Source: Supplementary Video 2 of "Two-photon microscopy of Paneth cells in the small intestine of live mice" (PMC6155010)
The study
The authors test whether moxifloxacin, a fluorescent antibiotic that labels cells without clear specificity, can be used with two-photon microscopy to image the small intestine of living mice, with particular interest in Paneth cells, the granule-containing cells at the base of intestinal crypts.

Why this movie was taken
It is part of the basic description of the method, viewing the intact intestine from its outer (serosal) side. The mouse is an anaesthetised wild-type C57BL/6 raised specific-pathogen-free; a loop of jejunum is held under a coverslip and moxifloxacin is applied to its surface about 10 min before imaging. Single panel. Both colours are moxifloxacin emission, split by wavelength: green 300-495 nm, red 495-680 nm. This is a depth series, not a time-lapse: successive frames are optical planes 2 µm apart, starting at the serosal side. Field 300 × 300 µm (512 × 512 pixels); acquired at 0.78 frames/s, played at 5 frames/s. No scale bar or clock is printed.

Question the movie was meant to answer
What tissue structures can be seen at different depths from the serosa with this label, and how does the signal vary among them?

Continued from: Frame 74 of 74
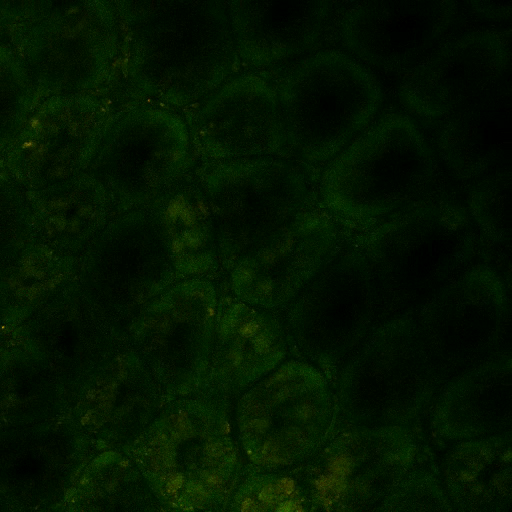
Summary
The jejunal wall places its movement machinery outside its renewing, defended epithelium, and this series crosses both in 74 planes over about 95 s; later frames are deeper, not later stages. In frames 2-5 the wall moves about every 0.8-0.9 s, probably with breathing. By frame 8 (14 µm) the plane cuts muscle, probably longitudinal. At frame 18 (34 µm) a mesh, probably myenteric plexus, lies between perpendicular muscles that would shorten and narrow the gut. Circular muscle dominates at frame 28 (54 µm). Because the wall slopes, the first rounded crypt granules appear by about frame 32 (62 µm), while muscle persists elsewhere until about frame 54 (106 µm). Neuron-like cells, probably submucosal plexus, lie just above some crypts (frames 42-50). Crypt bases show granule-poor cytoplasm, then packed, probably Paneth, granules. From frame 57 (112 µm) these surround lumens opening in more and more crypts, an arrangement suited to discharging antimicrobials inward, though no secretion was seen. By frame 74 (146 µm) the deepest-cut crypts retain only granule-poor rims. Signal falls everywhere after about frame 66.

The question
The movie answers clearly for tissue structure and partly for cell identity and signal strength. Moxifloxacin shows a surface blurred by motion (frames 1-3), nerve-plexus-like mesh between muscles (frame 18), circular muscle with beaded processes (frames 18-49), then submucosa and crypts (frames 32-74). Granule-rich cells at crypt bases are brightest and strong in both bands (frames 46-57); muscle, stroma and epithelial rims are dimmer and mainly short-wavelength, while ganglion neuropil has more long-wavelength signal. Vessel-like channels and lumens look dark. Paneth identity rests here on position and morphology; in the study's triple-stained movie, similar round moxifloxacin granules fill lectin (UEA-1)-outlined wedge cells with basal nuclei around the lumen. Brightness across depths cannot be compared directly, because all layers brighten between about frames 41 and 46 and later dim together. Villi were not reached.

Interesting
Neighbouring granule-filled cells differ in brightness and long-wavelength share (frames 52-61). This could reflect granule maturity, pH or contents, or a different cell type. The difference is clear, its cause uncertain. Spectral or lifetime imaging, then lysozyme and MUC2 staining of the same crypts, would test it.

Coarse, long-wavelength-rich clumps sit at some crypts' basal edges, inside the crypt outline, and vanish within a few planes (frames 57-61). Irregular clumps also appear at crypt bases in the study's undrugged control, where round packed granules do not stand out, so these may be partly autofluorescent lipofuscin or lysosomes rather than drug alone. Their basal, probably epithelial, position is fairly secure, their identity is not. Imaging one crypt before and after the drug, with a lysosomal dye and a macrophage reporter, would separate these.

Angular cells with pale nuclei and long-wavelength-rich cytoplasm occupy the ganglion, beside a crowded, spindle-celled intermuscular space (frame 18). Neurons are likely; the spindle cells could be interstitial cells of Cajal, glia or macrophages. Neuronal reporters, KIT, glial and macrophage markers would identify them, and calcium imaging with and without the drug would test whether labelling alters activity.

